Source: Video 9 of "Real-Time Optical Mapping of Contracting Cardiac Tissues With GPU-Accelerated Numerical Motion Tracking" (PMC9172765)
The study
The authors test five open-source optical flow algorithms (Farnebäck, Lucas-Kanade, Brox, NVIDIA, TV-L1) for tracking and digitally stabilising motion in fluorescence recordings of contracting hearts and heart cell cultures, made without drugs that stop contraction.

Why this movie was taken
It applies the algorithms to an isolated rabbit heart in sinus rhythm, stained with the voltage-sensitive dye Di-4-ANEPPS, whose measured fluorescence falls (darker) on depolarisation. It was recorded at 500 fps, 256 × 256 pixels, with a MiCAM N256 camera. Six columns, A to F, show the same heart. Top row: greyscale fluorescence video. Bottom row: the same video normalised pixel by pixel over time, so grey levels show relative change at each pixel. A, set apart, is probably the uncompensated recording and B to F the five algorithms, perhaps in the order listed above; the frames do not name them. No scale bar or clock is printed, and playback timing is not stated.

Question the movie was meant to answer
How do the heart video and the normalised maps compare between columns over the beat?

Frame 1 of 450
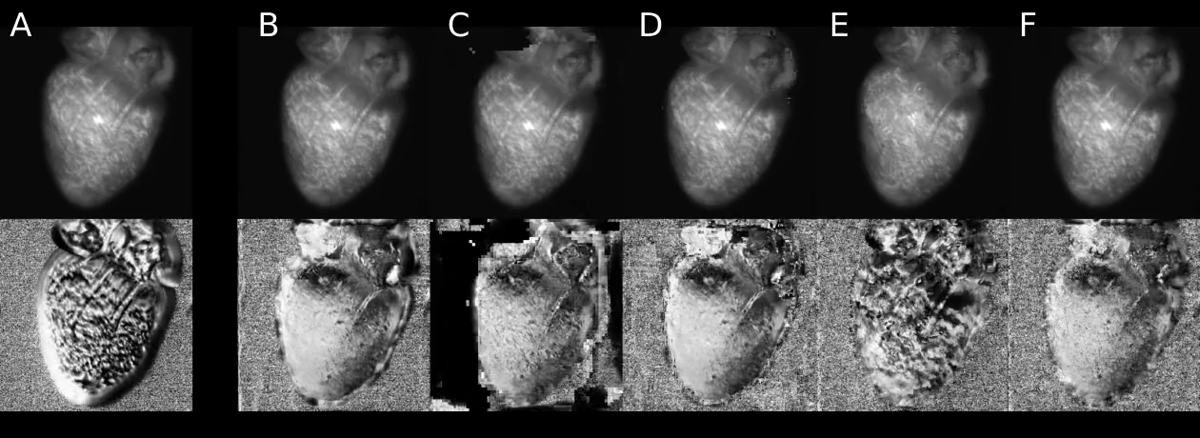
This is an isolated rabbit heart beating in its own sinus rhythm, with the atria and great vessel stumps at the base and the ventricles tapering to the apex. Normally the sinoatrial node fires, the atria depolarise, the AV node delays the impulse, and the Purkinje network then excites the ventricles almost at once. Calcium entry and release couple each action potential to contraction. Di-4-ANEPPS in the myocyte membranes dims on depolarisation, but the contracting wall also carries its bright and dark texture across the pixels, and this can swamp a voltage change of a few percent. The experiment asks whether tracking the tissue separates the two.

Much of the ventricular wall now appears near resting potential, since it is fairly uniformly light in the normalised maps of B, C, D and F. Darker patches near the base and beyond the oblique vessel, probably lying in the interventricular groove, could be myocardium that is still or newly depolarised, or leftover motion and lighting effects; one frame cannot decide. In A, streaks following the surface texture and a bright rim along the free wall and apex show displaced tissue rather than voltage. E stays mottled, suggesting that its tracking left motion behind.

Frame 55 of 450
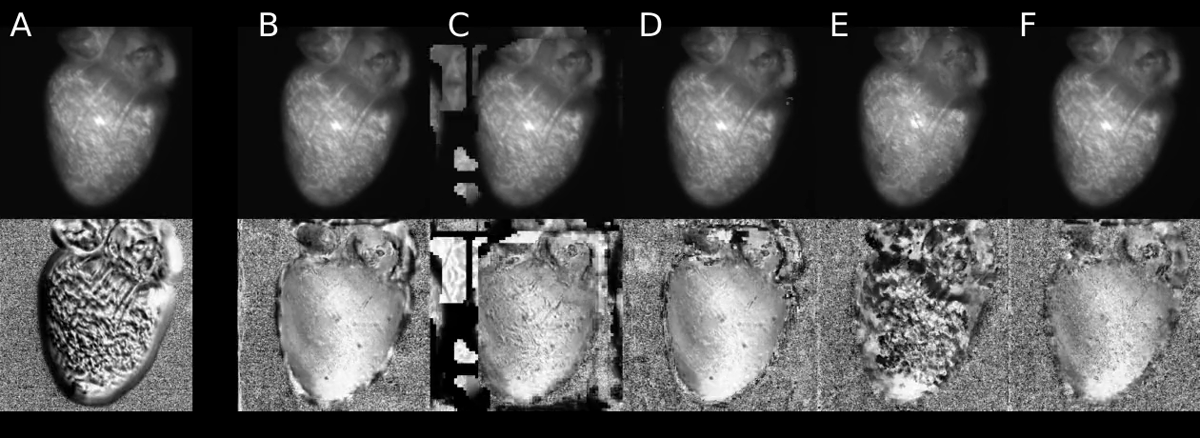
The ventricles most likely finish recovering over this interval and settle toward rest, with no new activation crossing them. The dark patch near the base clears in B, C, D and F without spreading, and most of the wall ends evenly light. Late repolarisation, as potassium currents restore the resting potential, would fit. So would fading motion or lighting error.

The atria, however, may fire near the start. Within about four frames the appendage beside the groove darkens and a sharp dark step crosses the inner half of the opposite appendage, then fades over roughly ten frames. So abrupt a step, shared by B, D and F, fits atrial depolarisation better than slow motion does, though motion is not excluded. No ventricular upstroke follows, so the impulse was probably stopped by an AV node still refractory from the beat just ending.

A dark band along the free wall beyond the groove appears briefly and then vanishes. Its place beside the moving edge suggests shading more than voltage.

The heart is still moving: in A the texture is most displaced about 20 frames in and then returns, as the free-wall and apical rim turns from bright to dark. This is probably the end of contraction, then relaxation and filling. E remains mottled, so its voltage pattern cannot be read.

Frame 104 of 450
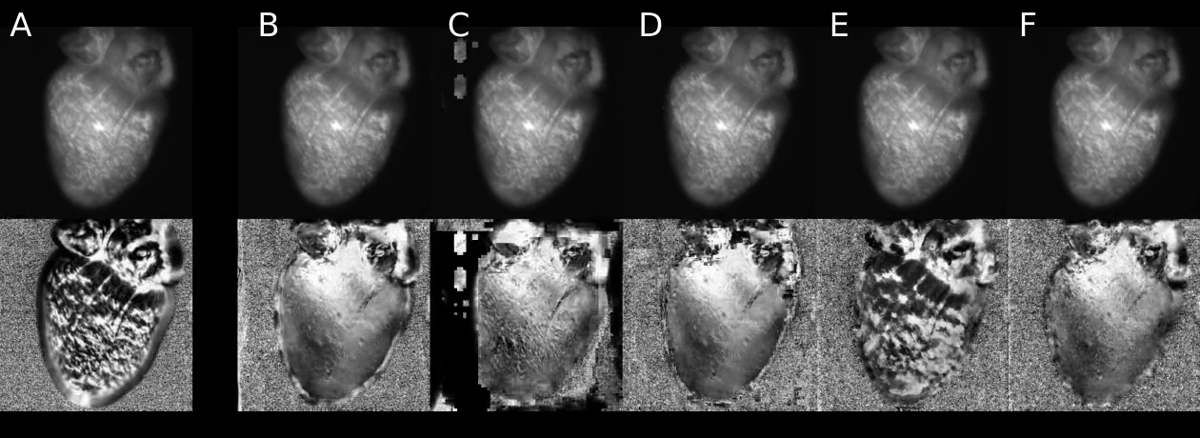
A new heartbeat begins, with the atria depolarising before the ventricles. In the stabilised maps, a sharp darkening starts on the atrial roof between the appendages and within about three frames runs into the appendage opposite the groove and along the atrial margin above the base. It crosses in B, D and F while the ventricles are still light, so it is probably the atrial impulse spreading from the sinoatrial node. The other appendage then turns patchily dark more slowly, more as a contracting atrium would.

The lower ventricular wall dims about 16 frames after that atrial step. Such a pause is what AV nodal delay should produce. By the end, the lower wall on both sides of the groove is darker while the base stays light, in B, C, D and F alike. Purkinje fibres probably deliver activation there first, and sodium entry depolarises the myocytes, leaving the base until last. Agreement between four trackers supports voltage, but shared lighting changes remain possible.

Between the two beats, the opposite free wall darkened over some 20 frames and recovered without a front sweeping across, so shading during filling is likelier than activation. A and E show mainly displaced surface texture, which masks this sequence.

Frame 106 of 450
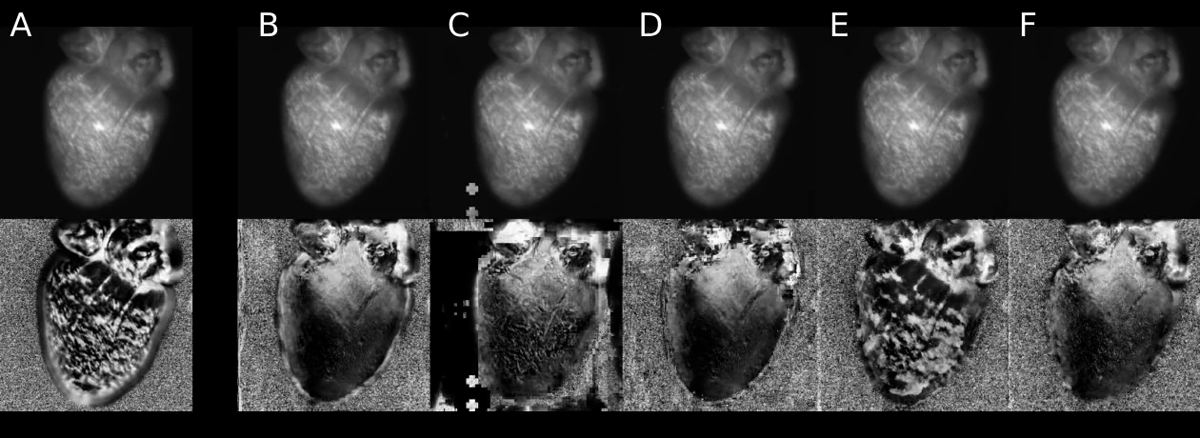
The ventricles are now depolarising rapidly, with excitation reaching the apex and the free wall away from the groove ahead of the base. In B, D and F, and more coarsely in C, the lower wall goes from mid-grey to nearly black within two frames. The dark region extends toward the base, which is only beginning to dim. Probably the Purkinje network excites broad areas of muscle almost together, and sodium current through gap-junction-coupled myocytes carries activation onward.

The muscle has scarcely moved: the heart's outline holds still, and A keeps almost the same surface texture. This favours voltage over the shading caution in the last note. It also fits the usual electromechanical delay, because calcium release and crossbridge force follow the upstroke by several milliseconds.

A and E darken slightly in the lower wall too, but their retained texture obscures the front. The atrial regions change little, so their state is unclear.

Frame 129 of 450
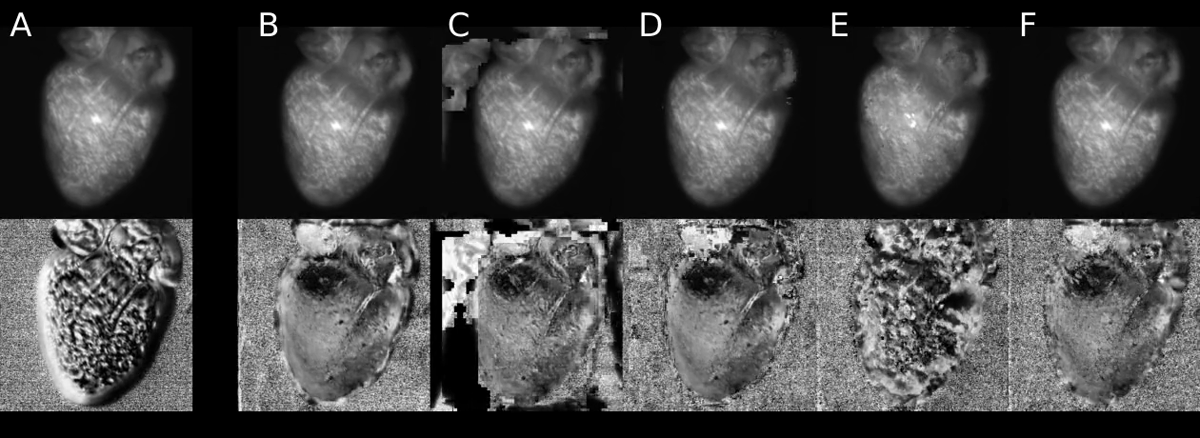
The ventricles complete their depolarisation and begin to contract. Within four frames the darkness in B, C, D and F reaches the base, so nearly the whole visible wall is excited, confirming the base as the late region. The wall then lightens, first along the free wall opposite the groove and then across the apex and middle. Muscle beyond the groove stays darker for longer, and a patch beneath the atria is still dark at the end.

A stays almost unchanged while the base depolarises. Its surface pattern then rearranges and its free-wall and apical rim brightens, as expected when calcium-driven crossbridge force follows excitation.

The lightening probably includes the fall from the action potential peak toward plateau or repolarisation, with the late-activated base lagging. Since it coincides with motion, changed lighting may contribute, so recovery timing is uncertain. The atrial appendages lighten too, perhaps repolarising, although their movement could do the same. E remains unreadable.

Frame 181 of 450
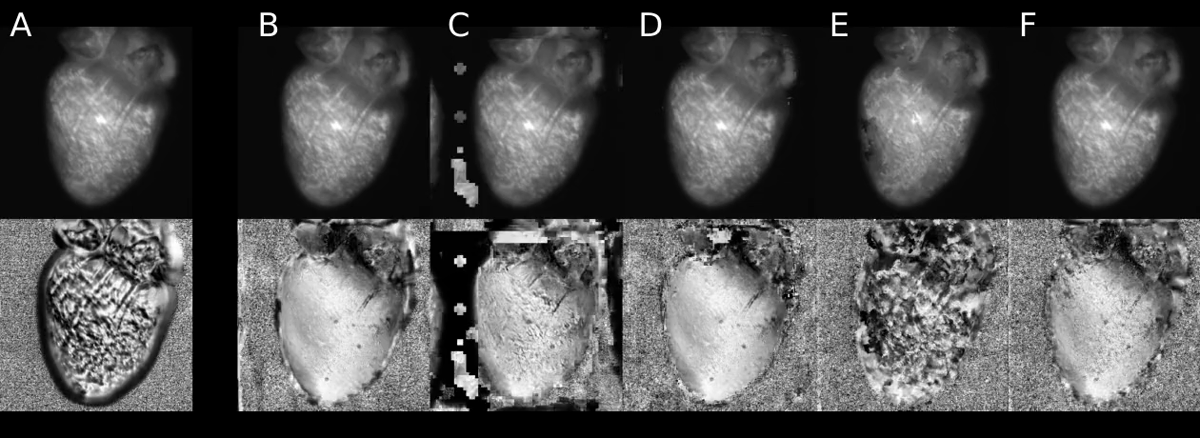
The ventricles finish repolarising and then relax. In B, C, D and F the lightening spreads until only the patch beneath the atria is dark. That patch shrinks without sweeping outward and is nearly gone once the rest of the wall is lightest. The base, excited last, therefore appears to recover last, as potassium currents return its myocytes toward rest. The same sequence closed the previous beat, so the first frame's basal patch was probably late recovery too, though a motion error repeating each beat could look alike.

In A the free-wall and apical rim fades from bright to dark just as the basal patch clears, and the texture shifts sharply. This fits relaxation as calcium is pumped back into the sarcoplasmic reticulum and crossbridges detach. The free edge beyond the groove then darkens and clears, as it did last beat; with no activation sweep, changing shading is likelier than voltage.

In the last two frames the atria probably fire again. An abrupt dark step fills the atrial roof between the appendages and enters the one opposite the groove, in the same place and at the same speed as the step that preceded the last ventricular beat, 93 frames earlier. The ventricles are still light, so any impulse has not yet crossed the AV node. E stays mottled.

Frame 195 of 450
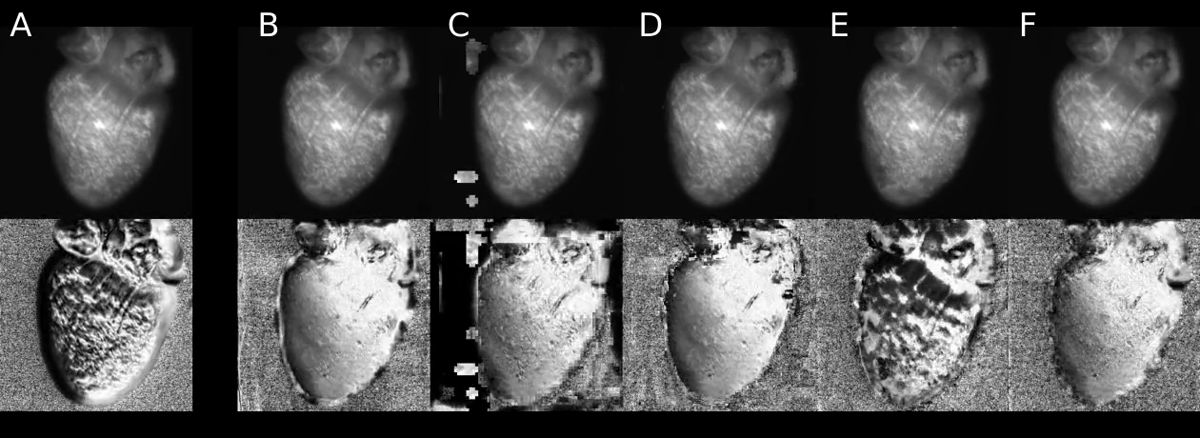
The atria are now depolarised and probably contracting, while the ventricles rest in diastole and wait for the AV node. The dark step that had just entered the appendage opposite the groove covers it within about five frames, while the roof behind it starts to lighten. The appendage then partly lightens, with its edges rearranging. This repeats the step that came before the last ventricular beat, so a new atrial beat is likelier than motion alone, although atrial contraction adds to the later change.

In B and D, and less clearly in F, the last shadow beneath the atria lifts and the basal wall becomes the lightest region. C agrees more coarsely. The free wall opposite the groove meanwhile dims gradually, fading toward the still-light base, as it did before the last beat. Such a slow, graded change without a sharp front fits shifting illumination as the wall fills and turns better than sodium-driven activation, though some true voltage change cannot be excluded.

The heart is moving fast: A's texture travels in one direction through most of this interval, as late relaxation, filling and the atrial contraction probably overlap after a short diastole. E develops broad dark basal bands where B and D are light, so these are probably tracking errors.

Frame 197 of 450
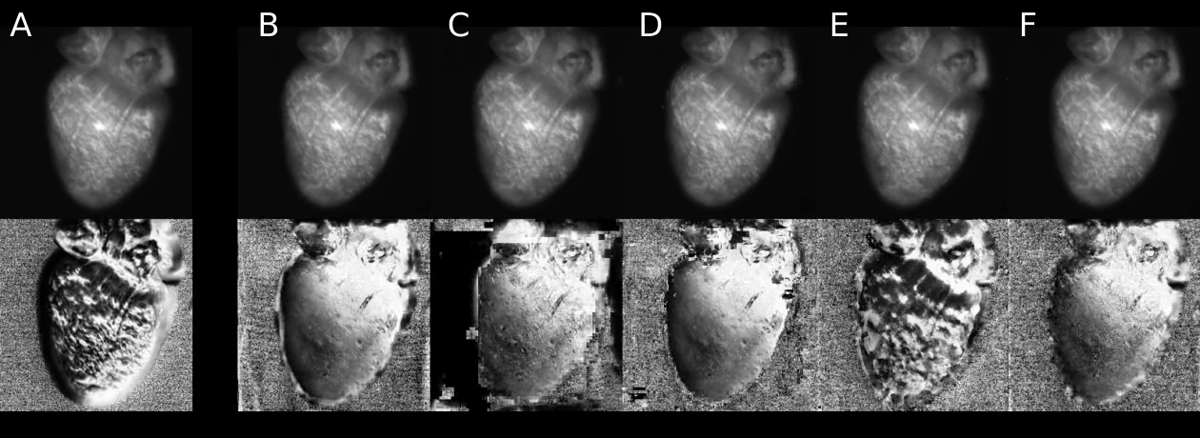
The next ventricular beat is probably starting. Within two frames, the lower and middle ventricular wall and the free wall opposite the groove dim in B, C, D and F, while the base stays light. Excitation led at the base's expense in the same way during the last beat, so Purkinje fibres have probably begun opening sodium channels in this muscle first, with the base still near rest. The dimming comes about 16 frames after the atrial dark step, almost the same wait as in the last beat, as expected of an impulse held at the AV node.

This time the heart is not still. A's texture keeps drifting at nearly the speed of the previous frames, probably because filling and atrial contraction run into this early beat. The drift does not speed up, however, while the dimming suddenly does, and it appears over a broad area at once. That favours depolarisation over the earlier slow fade, although the fade gave the free wall a head start and still contributes. E's bands persist and hide the change.

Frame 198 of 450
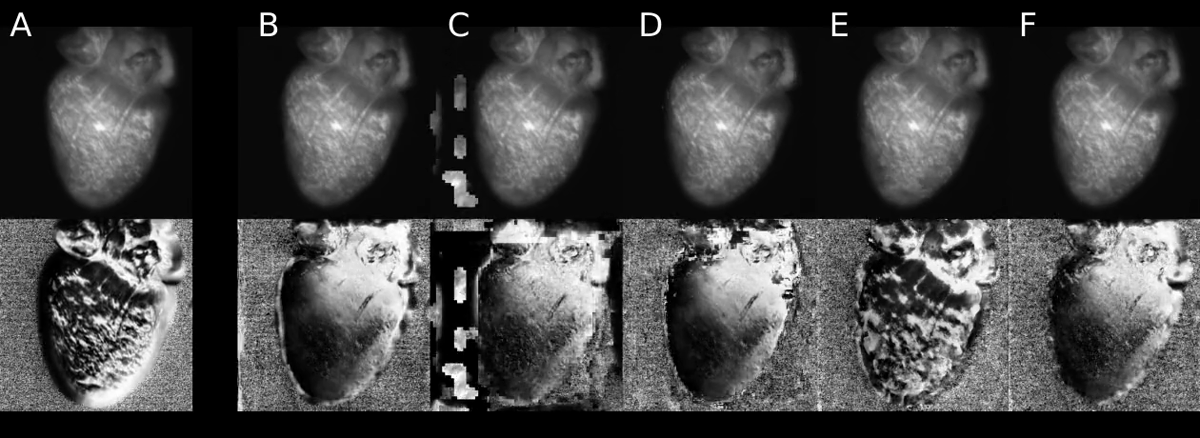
The ventricles are now clearly depolarising, strengthening the last note's reading of a new beat. In one frame the middle and lower wall falls from mid-grey to dark in B, D and F, and more coarsely in C. The base stays light and has only begun to dim at its lower border.

Muscle on the flank just beyond the groove dims in the same step as the wall opposite, so both sides are being excited together. A strip along the flank's free margin stays greyer in B. It was bright beforehand and lies at the moving edge, so leftover lighting explains it as well as late activation would.

So broad a change at once suggests many Purkinje-muscle junctions firing almost together, with sodium current then spreading through gap junctions, rather than one wave crawling from a single site. Some of the apparent spread could be activation in deeper muscle reaching the surface.

A's texture drifts only slightly in this frame and in the same direction as before, so crossbridge force from this beat has probably not yet developed and motion cannot easily explain the darkening. E still hides it. C's bright blocks outside the heart are tracking errors, not tissue.

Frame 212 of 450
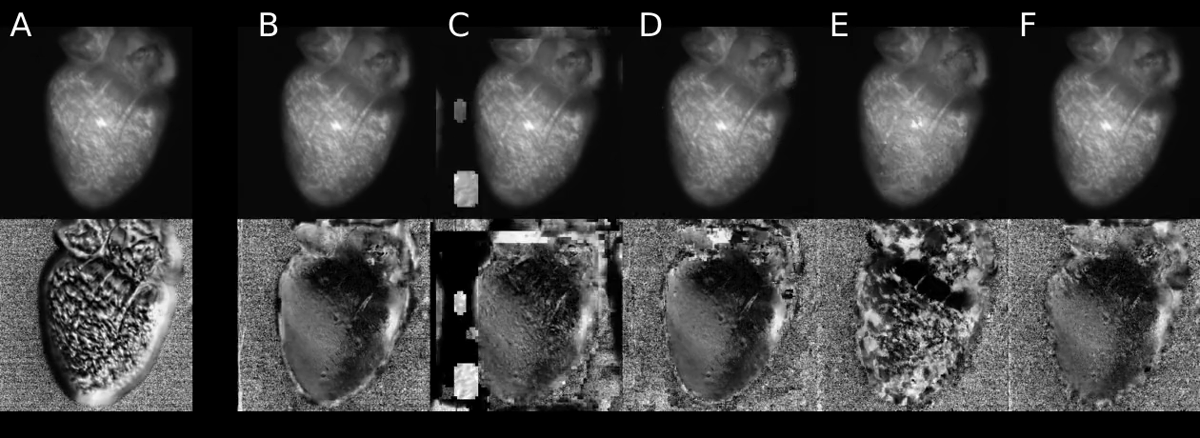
The ventricles complete their activation and go into the plateau and contraction. In B, D and F the lower and middle wall turns nearly black, the base follows two to three frames after the lower wall, and the free wall opposite the groove and the apex then begin to lighten. This repeats the last beat's apex-to-base order, with C agreeing coarsely, so it is probably a stable conduction sequence.

The early wall settles at mid-grey, darker than most of it was in diastole, so its myocytes have probably dropped from peak to plateau as sodium channels inactivate and calcium current holds them depolarised. Full repolarisation seems unlikely this early in the cycle. The lightening starts while A's texture has changed only modestly, favouring voltage, though motion may add later. The bright strip along the flank's margin persists, as shading at a turning edge would.

In the last two or three frames a new darkening runs from the basal margin beside the groove up into the atrial region. It is as abrupt as the earlier atrial steps and did not occur at this phase of the last beat, so it may be an extra atrial depolarisation, either ectopic or carried back from the AV junction. Contracting ventricles pulling on the atria remain an alternative. A's texture rearranges and its flank rim fades, fitting developing crossbridge force. E's basal blocks look like tracking errors.

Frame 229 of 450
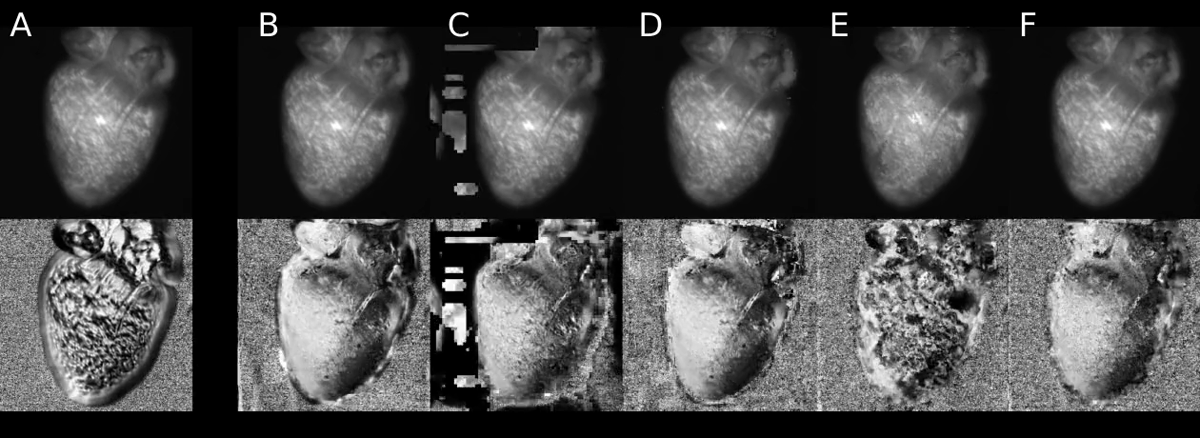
The ventricles are now going through the plateau and into early repolarisation, while the atria complete what looks like an extra beat. The dark step that rose from the basal margin reaches the inner half of the appendage opposite the groove within two frames. The roof and that appendage then lighten within about ten, while the appendage beside the groove stays dark. Earlier atrial steps began higher, on the roof between the appendages, so this one probably did not start from the sinus node. It comes about 32 frames after the last atrial step, when the AV node is probably refractory, and no new ventricular upstroke is seen here.

In B and D, and more coarsely in C and F, the base loses its deep shadow and settles at mid-grey, probably the same fall from peak to plateau that the free wall made earlier. The free wall opposite the groove lightens more slowly, the change spreading toward the groove and apex as calcium current wanes and potassium currents grow.

Muscle just beyond the groove stays darkest to the end. It may have a longer action potential, but shading on this turning flank could also contribute; its late recovery is not explained by late activation. The heart is moving throughout: A's texture and atrial edges rearrange strongly, so the slow lightening is less secure as voltage than the upstroke was. E remains unreadable.

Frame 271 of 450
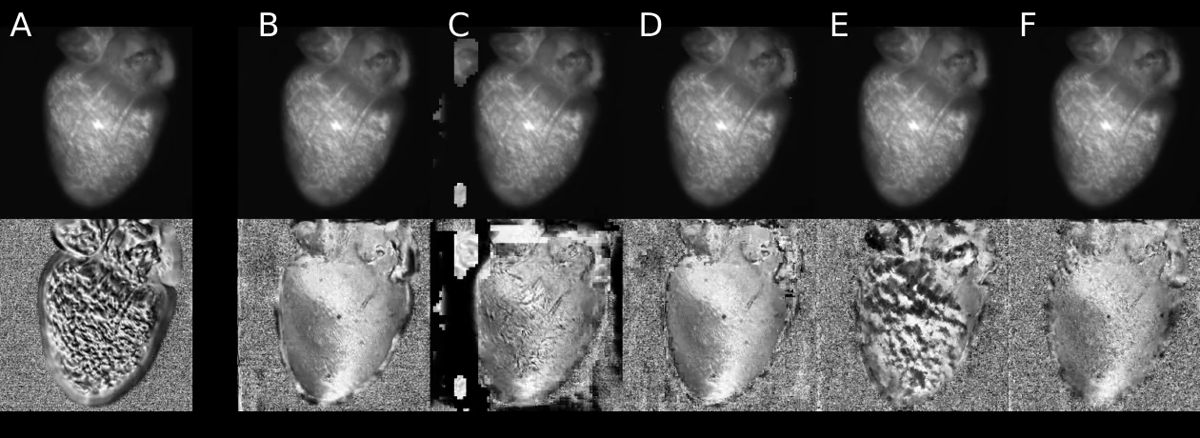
The ventricles finish repolarising and then relax toward diastole. In B and D, and more coarsely in C and F, the wall opposite the groove reaches its lightest level first. The basal shadow then fades, and the muscle beyond the groove clears last, its darkness withdrawing to the free edge before vanishing. Potassium currents are probably returning these regions to rest in turn. This weakens the earlier view that the base recovers last, although shading on the turning flank may prolong its darkness.

No ventricular upstroke appears at the usual wait after the extra atrial darkening, or anywhere in this interval. If that darkening was a true depolarisation, it was not conducted. Measured rabbit refractory periods are longer in AV nodal tissue (about 90-100 ms) than in atrial muscle (about 70-80 ms) (PMC4224508), so an early impulse can excite atrium and still die at the node.

The opposite free wall next dims slowly to mid-grey while the base stays light. It had therefore become lighter than its later resting level, so contraction probably added an illumination change to the voltage recovery. In A, the texture and apical rim shift strongly as this dimming begins, fitting relaxation as calcium is pumped away and crossbridges detach. E's texture-like bands show tracking error.

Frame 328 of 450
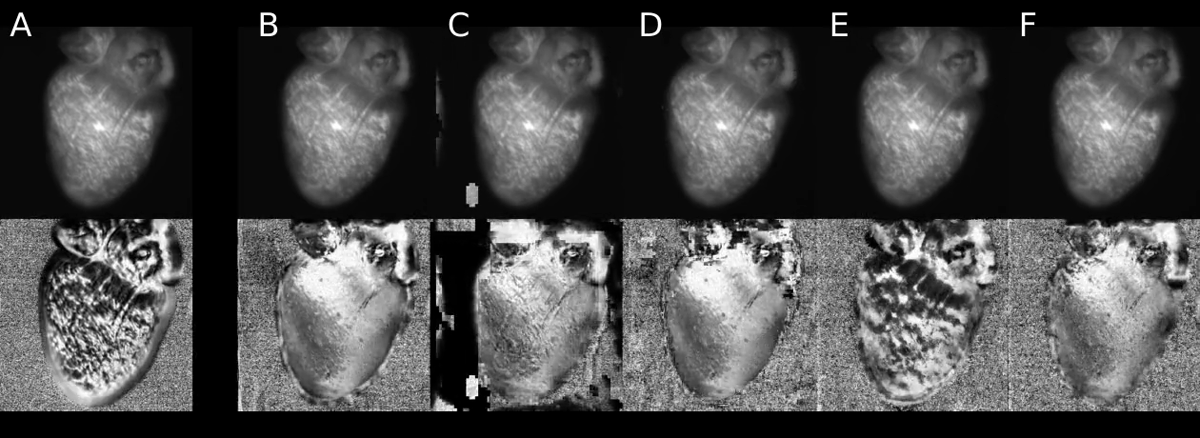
The ventricles pass through a longer diastole, and then the atria fire the next beat. In B, D and F, and less cleanly in C, the free wall opposite the groove darkens over about 20 frames while the apex and far flank brighten; both then fade back. Ventricular activation took only a few frames and reached the base, so this looks like the relaxing, filling heart shifting against the light. A's opposite edges change together too. The dimming nevertheless gets as dark as a real upstroke, showing that tracking alone does not remove lighting changes.

An abrupt dark step then starts on the atrial roof between the appendages and enters the one opposite the groove within about three frames, as before the first two beats and unlike the low-starting extra step. It probably marks the sinus impulse. That appendage next turns wholly dark and the other darkens more slowly, while A's atrial edges rearrange, so contraction adds to the later change. No abrupt ventricular darkening has followed, consistent with AV nodal delay.

If playback is uniform, this ventricular interval already far exceeds the previous one, so the rhythm is irregular. The long interval contains the non-conducted atrial step, which may have reset the sinus node and so delayed the next beat. E remains unreadable.

